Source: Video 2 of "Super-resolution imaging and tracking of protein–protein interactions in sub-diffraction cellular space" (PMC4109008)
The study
The authors split the photoconvertible fluorescent protein mEos3.2 into two non-fluorescent halves, fuse each half to one of two partner proteins, and image the pairs in which the halves join. The test pair in E. coli is MreB (an actin homologue) and EF-Tu (a translation elongation factor).

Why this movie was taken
It is the single-molecule tracking example in live E. coli producing mEosN-EF-Tu and MreB-mEosC; no drug treatment is mentioned for it. In this experiment, 20 ms pulses of 405 nm light every 3 s convert a few rejoined mEos3.2 molecules to their red form, which continuous 561 nm light excites. Bright spots in the single greyscale panel should report converted molecules, each marking one MreB–EF-Tu pair. Methods give tracking at 50 Hz; the caption says slowed 2-fold and played at 20 fps, which does not match exactly, so the frame interval is uncertain (about 20–25 ms). No clock or scale bar is visible, and cell outlines are not marked.

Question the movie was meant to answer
Can individual MreB–EF-Tu pairs be followed in a live cell, and how and where do they move, if at all?

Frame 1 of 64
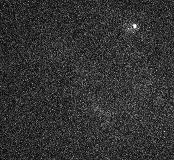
These are live E. coli cells making two fusion proteins whose partners normally do different jobs. MreB, the actin homologue, polymerises into short filaments under the inner membrane and guides the enzymes that insert new side wall, helping keep the cell rod-shaped. EF-Tu, one of the most abundant bacterial proteins, carries aminoacyl-tRNA to ribosomes, and other work reports that it also binds MreB. When the two meet, the mEos3.2 halves can refold together and become photoconvertible. Such refolding is usually close to irreversible, so a spot marks a pair that joined earlier, not a binding event caught live.

Motion should hint at where a pair resides: one held in a membrane-bound filament should barely shift over the roughly 1.5 s filmed, since MreB filaments elsewhere move at tens of nanometres per second, whereas a freely diffusing pair would smear within a single exposure.

At the start, one converted complex dominates the field as a compact bright spot, with weak haze beside it. Its sharpness suggests it moved little during this exposure, though one frame cannot establish tethering. Nearly all other pairs are presumably unconverted and dark. Fainter diffuse patches elsewhere may be cell autofluorescence or out-of-focus molecules; without outlines, I cannot place the spot at membrane, pole or cell interior.

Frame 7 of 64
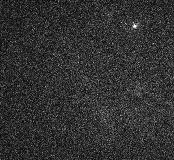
The bright MreB–EF-Tu complex is staying put, which strengthens the case that something in the cell holds it. Its spot keeps the same position through every exposure over about 120–150 ms. A free cytoplasmic complex of this size, probably diffusing at a micrometre squared per second or faster, would wander most of a cell width in that time. Incorporation into a membrane-bound MreB filament would explain the arrest, but an immobile clump of fusion protein would look the same. Filament-driven movement cannot be excluded either, because at the speeds known from other work it would cover only a few nanometres here.

The spot's brightness and shape vary without a lasting drop, so its fluorophore has not bleached, and I cannot tell from this whether it is one molecule or several. The faint haze beside it and elsewhere comes and goes between exposures; some may be fast or out-of-focus complexes, but none forms a track I can follow.

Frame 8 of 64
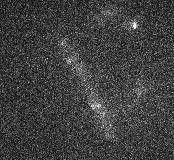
A whole rod-shaped E. coli body lights up within one exposure, far too fast for new protein synthesis, MreB–EF-Tu binding or split-mEos3.2 maturation. A band about ten times longer than wide appears where almost nothing was visible one frame earlier. Neighbouring areas brighten too, and so, more weakly, does the background outside the cells. Such a simultaneous response points to light, most likely the 20 ms 405 nm pulse, which could excite cell autofluorescence and convert some waiting mEos3.2 molecules; the MreB-only movie from the same paper shows similar one-frame flashes at regular intervals. If the band is about 1 µm across, it is roughly 9–10 µm long, so it is probably a filamentous cell or several cells end to end, since it dims near the middle.

Brighter patches within it could be newly converted MreB–EF-Tu pairs, some blurred by movement, or just uneven cell glow. If autofluorescence dominates, the band should vanish when the pulse ends; converted pairs should remain as spots until they bleach or blink. The earlier bright complex stays in place, so it was converted before this flash and remains held.

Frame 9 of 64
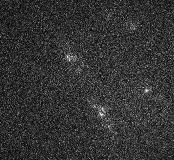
The 405 nm pulse appears to have ended, leaving what are probably newly converted MreB–EF-Tu pairs. The glow along the rod-shaped body has mostly faded within one exposure, as expected of pulse-excited autofluorescence, while one patch remains in each half and a compact spot has appeared in the hazy area beside the rod, probably another cell.

These signals differ in sharpness. The compact spot looks like a pair that barely moved during its exposure, perhaps held by an MreB filament. The two patches inside the rod are broader and uneven, which would fit pairs diffusing during the exposure, several pairs close together, or molecules out of focus. One frame cannot separate these.

The long-lived bright complex has dropped abruptly to faint haze in the same place. Blinking or bleaching of its fluorophore explains that more simply than escape of a complex held until now, and such a sudden drop fits one or very few molecules. If it reappears there, it blinked.

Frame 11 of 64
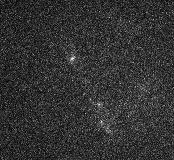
Some MreB–EF-Tu pairs now look mobile, unlike the earlier held complex. In one half of the rod, a broad patch dims, then gives way to a compact spot over about 40–50 ms. The spot lies about two spot widths from where the patch had been brightest one exposure earlier, some 0.6 µm if the rod is 1 µm wide. If this is one pair, that step in 20–25 ms implies about 4 µm²/s, within reach of a soluble complex and far too fast for MreB filament movement. A weaker lobe already lay close to the new site, though, so a second pair brightening there would look the same. In the other half, the patch breaks into several weak points; multiple mobile pairs are plausible, but I cannot link them into tracks.

The compact signal in the neighbouring cell gives way to spread haze, then nearly fades, which weakens my suggestion that a filament held it. It may have diffused or left focus, or bleached against background glow. The original long-lived complex has not reappeared, so blinking remains unconfirmed.

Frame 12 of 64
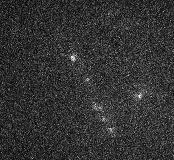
The sharpened MreB–EF-Tu pair in one half of the rod now barely moves: its centre shifts by only about a third of its spot width in 20–25 ms, unlike the jump just before. One pair that diffused and was then caught, perhaps by an MreB filament, would do this. So would a second, already held pair that took over the signal, and one quiet interval cannot prove capture.

In the neighbouring cell, a compact spot appears two to three spot widths from the one lost earlier, where there had been little signal. No whole-cell glow accompanies it, so this is probably a pair converted earlier that left a dark state, returned to focus or slowed enough to form a sharp image. It could be the earlier pair after diffusing across the cell, but the distance makes a different pair just as likely, so bleaching of the first is not excluded.

A weaker spot also lights up near mid-rod, perhaps another converted pair slowing or recovering from darkness. In the rod's other half, three weak patches stay within about a spot width of their earlier sites. This fits mobile or loosely confined pairs, but blinking and noise still prevent confident links between them.

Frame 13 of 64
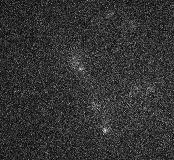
The pair in the rod's first half no longer forms a sharp spot, so my suggestion that an MreB filament had caught it now looks weak; any pause lasted only an exposure or two. Its compact signal has given way to haze at the old site, as a pair moving during the exposure or leaving focus would. A dimmer point appears three to four spot widths farther along the rod's long axis. If a spot is about 300 nm wide, one pair making that step in 20–25 ms would need more than 10 µm²/s, above the 4–8 µm²/s expected for free EF-Tu (PMC5770553), and haze remains at the old site. The point is therefore more likely a second pair than the same one in flight.

In the other half, the scattered weak patches fade while a compact spot sharpens near the far end, one to two spot widths from an earlier patch there, perhaps a mobile pair slowing. The neighbouring cell's spot again dissolves into spread haze, favouring a pair that moves or changes focus over one stably held, though blinking could contribute.

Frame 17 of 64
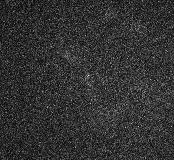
Several separate MreB–EF-Tu pairs, rather than one fast traveller, seem to account for the signals along the rod. The spot at the far end shifts by about a spot width toward mid-rod in one exposure, then is lost. The next signals appear four and six spot widths away, too far for one pair to diffuse in 20–25 ms, and near sites where weak patches were visible earlier. Bleaching or darkening of one fluorophore while others sharpen fits better than a crossing.

In the first half, the haze and the separate point are visible together, so at least two pairs are present there. A third signal sharpens nearer mid-rod, stays within a spot width for an exposure, then blurs.

In the neighbouring cell that held the original bright complex, a weaker spot sharpens about one spot width from that complex's site, barely moves over three exposures, then fades to haze. The old fluorophore may have returned after a dark state, but a complex that had been so still would also have had to move, so another pair is as likely. The half of the rod with the far-end spot has lost most of the signal gained after the pulse, as expected if converted fluorophores bleach or go dark, though faster movement or defocus could contribute.

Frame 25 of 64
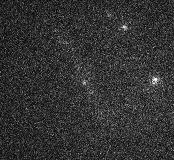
MreB–EF-Tu pairs in the rod now show different mobilities side by side. Up to four compact signals line up along the long axis. One stays within a third of a spot width for four exposures (about 60–75 ms), nearly as still as the complex held at the start, so an MreB filament could be holding it; a clump would look similar. A second begins farther out, then moves over successive exposures toward the outer end, about three spot widths in some 100–125 ms. If the rod is 1 µm wide, its steps give very roughly 0.5–1 µm²/s, far too fast for a filament and slower than free EF-Tu, but close to the 0.5 µm²/s reported for mobile MreB in B. subtilis (PMC7468405). A third, near mid-rod, is seen in most exposures and wanders within one to two spot widths, as one slowly diffusing pair would, though molecules taking turns remain possible. The fourth recurs near one site and fades.

In one neighbouring cell, a patch shifts by nearly two spot widths, then sharpens, as a mobile pair slowing would. In another, a bright spot emerges from darkness, then brightens while shifting about a spot width. I see no whole-cell flash accompanying it, so recovery from a dark state, return to focus or spontaneous conversion are all possible.

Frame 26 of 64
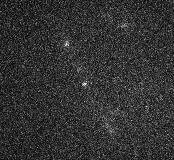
Neighbouring MreB–EF-Tu pairs now behave differently within a single exposure. The bright pair in one neighbouring cell, which had just brightened from darkness, vanishes in 20–25 ms with no comparable signal nearby. A dark state or bleaching of its fluorophore explains this most simply, and an abrupt loss fits one or very few molecules. A fast move or loss of focus would more likely leave haze, though neither is excluded.

In the other neighbouring cell, the sharpened spot spreads into a dim streak around nearly the same site, so the slowing I suggested there was brief at best, if this is one pair.

Along the rod, the pair near mid-rod sharpens and moves only a fraction of its width, supporting local confinement. Toward one end, faint haze gives way to a compact spot within about a spot width, as a pair slowing would, though another lighting up fits too. Toward the other end, signal stays diffuse, perhaps mobile or out-of-focus pairs.

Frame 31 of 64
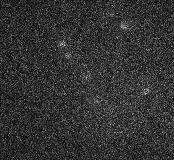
The stillest MreB–EF-Tu signal is now a weaker spot just inside the rod's end. It keeps its site for four exposures (about 60–75 ms), moving no more than localisation noise would produce for a fixed molecule. An MreB filament could hold it, as could clumped protein. Beside it, the brighter spot at the rod's end behaves differently: it stays for about 100–125 ms with no net travel, yet its centre jumps by up to a full spot width between exposures. That looks like a pair diffusing in a small space, perhaps bounded by the pole, more than one fixed to a filament. Both are visible together, so there are probably at least two pairs.

In the neighbouring cell, a spot alternates between sharp and fuzzy and moves by up to about a spot width around one site, so my frame 26 reading that its slowing was brief now looks wrong. It is confined without being rigidly held.

The mid-rod pair dims, then spreads into haze within about 50 ms, so it was not lastingly held; defocus or blinking could contribute. Weak signal later returns one to two spot widths away. Elsewhere, a compact spot emerges without a whole-cell flash, perhaps a pair recovering from a dark state or returning to focus.

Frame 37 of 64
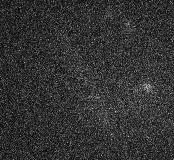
Two neighbouring cells each appear to keep an MreB–EF-Tu pair in one area even when its signal fades. In one, a pair brightens, shifts by a half to somewhat more than a whole spot width between exposures over some 60–75 ms, fades, and returns dimly in the same area. In the other, a fuzzy spot shifts by up to a spot width or slightly more, almost disappears for one exposure, then returns brightly nearby. Movements that large fit pairs diffusing locally better than pairs fixed to a filament. A short dark state would explain the gap, because a bleached fluorophore could not return; movement out of focus, or a second pair lighting up, would look similar.

Along the rod, the two end signals are lost within about 50 ms. The inner one had not moved before it vanished, so its loss fits bleaching or a dark state better than release; the outer one could have done either. Two mid-rod sites recur intermittently, then dissolve into haze, perhaps through local confinement, or through several molecules taking turns. Beyond mid-rod, a spot sharp for one exposure gives way to haze, as a mobile pair pausing would. No whole-cell flash renews the supply, and the rod dims overall.

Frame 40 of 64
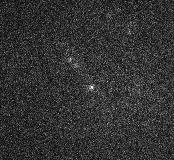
Near mid-rod, an MreB–EF-Tu pair becomes brighter and still, after either moving or lighting up. Two spots sharpen out of haze there. One exposure later a single streak lies less than a spot width from the weaker spot and a little over two from the brighter, with its tail pointing back toward the brighter. The streak then tightens into a bright compact spot that shifts only about a third of its width. If the brighter pair made the move, it diffused at about 5 µm²/s and was then caught, perhaps by an MreB filament; the tail supports movement during the exposure. Since the weaker spot lay so near the final site, a confined pair brightening there as its neighbour went dark is at least as likely.

In one half of the rod, a spot keeps its site to a fraction of its width over three exposures (40–50 ms) while a brighter neighbour appears beside it in the last, so at least two pairs are probably present. No whole-cell flash precedes these returns, so the rod's earlier dimming was not all bleaching; blur or dark states contributed.

The neighbouring cell's pair sharpens, shifts by about a spot width, holds still for an exposure, then is lost in one. It has gone dark before, so bleaching is not established.

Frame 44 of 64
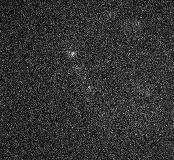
The MreB–EF-Tu pair that tightened near mid-rod stays confined, so the pause I suggested there was not momentary. Across four exposures (about 60–75 ms), its spot alternates between sharp and fuzzy and shifts by about a third to two-thirds of its width, with no net travel. Free diffusion at about 1 µm²/s would typically have carried it nearly two spot widths. Its wobble exceeds that of the complex held at the start, so it looks loosely tethered or caged rather than rigidly fixed; an MreB filament or clumped protein could still be what retains it. It then dims abruptly to a weak point close by, which fits blinking, bleaching or defocus better than a long escape.

In the rod's half, two signals give way to one bright spot, which shifts one to two spot widths outward in one exposure and then nearly stops, while haze lingers at the inner site. One pair moving and slowing would do this, as would two neighbours lighting up in turn.

In a neighbouring cell, a spot sharpens for one exposure and then spreads to haze, with a weaker signal across the same cell, probably mobile or defocusing pairs. There is no whole-cell flash.

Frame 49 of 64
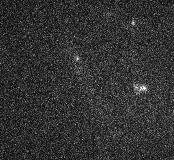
The brightest MreB–EF-Tu signal now comes from a neighbouring cell, where broad haze gives way within one exposure to a bright, two-lobed patch that keeps its site in the next. Its lobes are about two spot widths apart, so several confined pairs or a protein clump fit better than one held pair; one bright complex moving locally or out of focus remains possible. With no whole-cell flash, dark-state recovery or return to focus seems likelier than pulsed conversion.

In the rod's half, the spot I thought had nearly stopped dims to haze two to three spot widths farther out, then returns inward by about three spot widths over four exposures. If this is one pair, the pause was brief and it diffuses at roughly 1–2 µm²/s, as an unpolymerised complex could and a filament-bound one could not. A second signal coexists with it for two exposures, indicating probably two pairs; the final single spot fits the inward path best but lies between their sites and cannot be assigned with certainty.

Mid-rod signal almost vanishes, returns near the same site for one exposure, then is lost, consistent with a confined pair blinking. In another cell, haze sharpens into a spot about a spot width from where the first bright complex sat, as a slowing or recovering pair would.

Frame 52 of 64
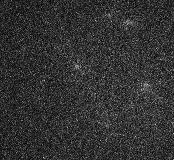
The two-lobed signal in the neighbouring cell now looks like at least two separate MreB–EF-Tu sources, making one locally moving complex less likely than I allowed at frame 49. Its lobes are first seen side by side with a gap between them; the inner one is then lost within one exposure while the outer shifts by less than a spot width, then dims over the next. Sudden loss on one side fits blinking or bleaching of one or a few fluorophores; an immobile protein clump could still hold several.

In the other cell, the pair brightens as it shifts by about a spot width, then stays within a third of a width while it spreads into dim haze over two exposures. A brief hold ending in release would do this, as would defocus.

In the rod's half, two sites a little over two spot widths apart are visible together, supporting two pairs. Both blur into haze, then a weak spot returns near the inner site, perhaps a confined pair reappearing. Weak signal also returns for one exposure at the mid-rod site where a pair had been confined, which favours blinking there over escape. No whole-cell flash occurs, and the signal dims overall.

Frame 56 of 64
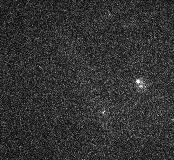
An MreB–EF-Tu pair in one half of the rod can now be followed step by step, and it drifts rather than settles. Faint haze gives way to a spot about three spot widths away, a link too long to trust. From then on the spot moves by a little over half its width in each of three successive intervals, with little net travel along the rod. If the rod is 1 µm wide, such steps give roughly 0.4–0.6 µm²/s, far faster than an MreB filament and slower than free EF-Tu, as expected of a mobile MreB-containing complex. It brightens, then dims in the last exposure.

In a neighbouring cell, broad haze lasts about 80–100 ms, then a bright spot and a weaker lobe appear within one exposure, one to two spot widths apart. They look too bright for slowing alone; return to focus or recovery from darkness probably contributes, since no whole-cell flash precedes them. Two pairs are likely, but one moving during the exposure is possible.

Elsewhere, one spot brightens in place, then fades within two exposures, as blinking or bleaching would cause. Another steps nearly two spot widths before it is lost, fitting a mobile pair.

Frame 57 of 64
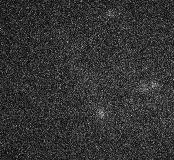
The bright MreB–EF-Tu complex in the neighbouring cell does not stay where it appeared, so nothing seems to have held it for longer than an exposure. Within 20–25 ms its sharp spot is gone. Broad haze lies within about a spot width of the weaker lobe's site, and a faint, patchy spot appears more than four spot widths from the lost one. One pair making that step would need nearly 20 µm²/s, well above the 4–8 µm²/s expected for free EF-Tu (PMC5770553), so the faint spot is probably a different pair. The combined signal is much dimmer, so a dark state, bleaching or defocus probably took the bright one, while the haze may be either pair moving during the exposure.

In the rod, the pair being followed blurs into a wider patch and shifts by a little over half a spot width, much as before. Slow diffusion or loose confinement fits; firm capture by an MreB filament looks unlikely, although defocus would also blur a held pair. No whole-cell flash accompanies these changes.

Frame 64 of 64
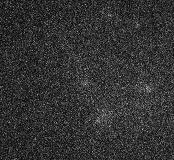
One MreB–EF-Tu pair in the neighbouring cell appears locally confined after all, so at frame 57 I was too quick to say nothing held signal there. The haze tightens into a bright spot that stays within about a spot width for some 60–75 ms, dimming and brightening once. It then nearly vanishes and returns dimly nearby. An MreB filament could confine it, as could a clump; the dim return may be blinking or another pair.

In the rod, the pair being followed moves about three spot widths toward the outer end over some 80–100 ms, then spreads into haze near there. It has been the main signal in an otherwise nearly dark rod for about twelve exposures, so it is the best case here for one molecule tracked. Its steps give very roughly 0.7–1.1 µm²/s, far too fast for filament movement, slower than free EF-Tu is expected to be, and nearer the 0.5 µm²/s of mobile MreB in B. subtilis (PMC7468405). A weak mid-rod spot also returns.

No further whole-cell flash occurs, as expected with pulses 3 s apart, and the remaining signal is faint. Pairs can thus be followed briefly, some mobile and some confined, but without an MreB or membrane marker this movie cannot show what confines them.

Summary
These E. coli make MreB, which polymerises under the inner membrane and guides side-wall growth, and EF-Tu, which delivers tRNA to ribosomes. When they meet, the mEos3.2 halves can rejoin, usually irreversibly, so each spot marks a pair formed earlier. From 0 to about 0.15 s, one complex in a neighbouring cell stayed fixed. At about 0.14–0.18 s, a whole rod about ten times longer than wide glowed for one exposure, probably autofluorescence during the 405 nm pulse; new spots followed while the first went dark. Between about 0.2 and 0.4 s, several pairs appeared, blurred and vanished along the rod. From about 0.35 to 1.1 s, some signals stayed nearly still for 60–75 ms, others wandered within one to two spot widths, and at least two travelled about three spot widths along the rod. Until the end at about 1.3–1.6 s, one pair drifted in an otherwise nearly dark rod. No further flash appeared; blinking, bleaching and defocus all probably contributed to the fading.

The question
Partly. Individual pairs can be followed for several exposures: spots in consecutive frames lie much closer together than spots in unrelated frames. Frames 1–8 show a fixed complex, and frames 18–21 and 28–32 show pairs nearly as still. Frames 20–31 and 53–64 show pairs moving in steps of up to one or two spot widths, very roughly 0.5–1 µm²/s if the rod is 1 µm wide. That is far too fast for MreB filaments, slower than free EF-Tu is expected to be (PMC5770553), and near the value for mobile MreB in B. subtilis (PMC7468405). Between these extremes, frames 39–44 show a pair confined near one site but not rigidly held. Larger jumps, of four spot widths or more, are probably different molecules lighting up in turn. Where they move is poorly answered: signals spread over the rod's whole length and most of its width, but nothing marks membrane or MreB. Filament binding, crowding and clumped protein remain possible causes of arrest.

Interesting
1. Many pairs seem mobile although MreB polymerises, yet slower than a free complex should be. They may contain unpolymerised, membrane-associated MreB, or the fusion may assemble poorly. I am moderately sure of the mobility, not the cause. Step-size distributions with and without A22, which disrupts MreB filaments, and with MreB alone labelled, would test this.

2. Signal recurs at individual mid-rod sites (for example frames 16–27 and 38–51), but these sites differ, and the middle of the rod holds no more spots than its share of the length. A septal confinement site is therefore not supported here, though few molecules are involved. Mapping many pairs against FtsZ and cell outlines would test it.

3. After the first bright complex went dark, spots appeared about a spot width from its site at frames 14–16 and again at frame 49. The fluorophore may have blinked, or a clump or favoured region may hold several pairs. Confidence is low, since the complex had been far stiller than that offset and mobile pairs pass there. Bleaching-step counts, and blinking measured on fixed pairs, would help separate these.

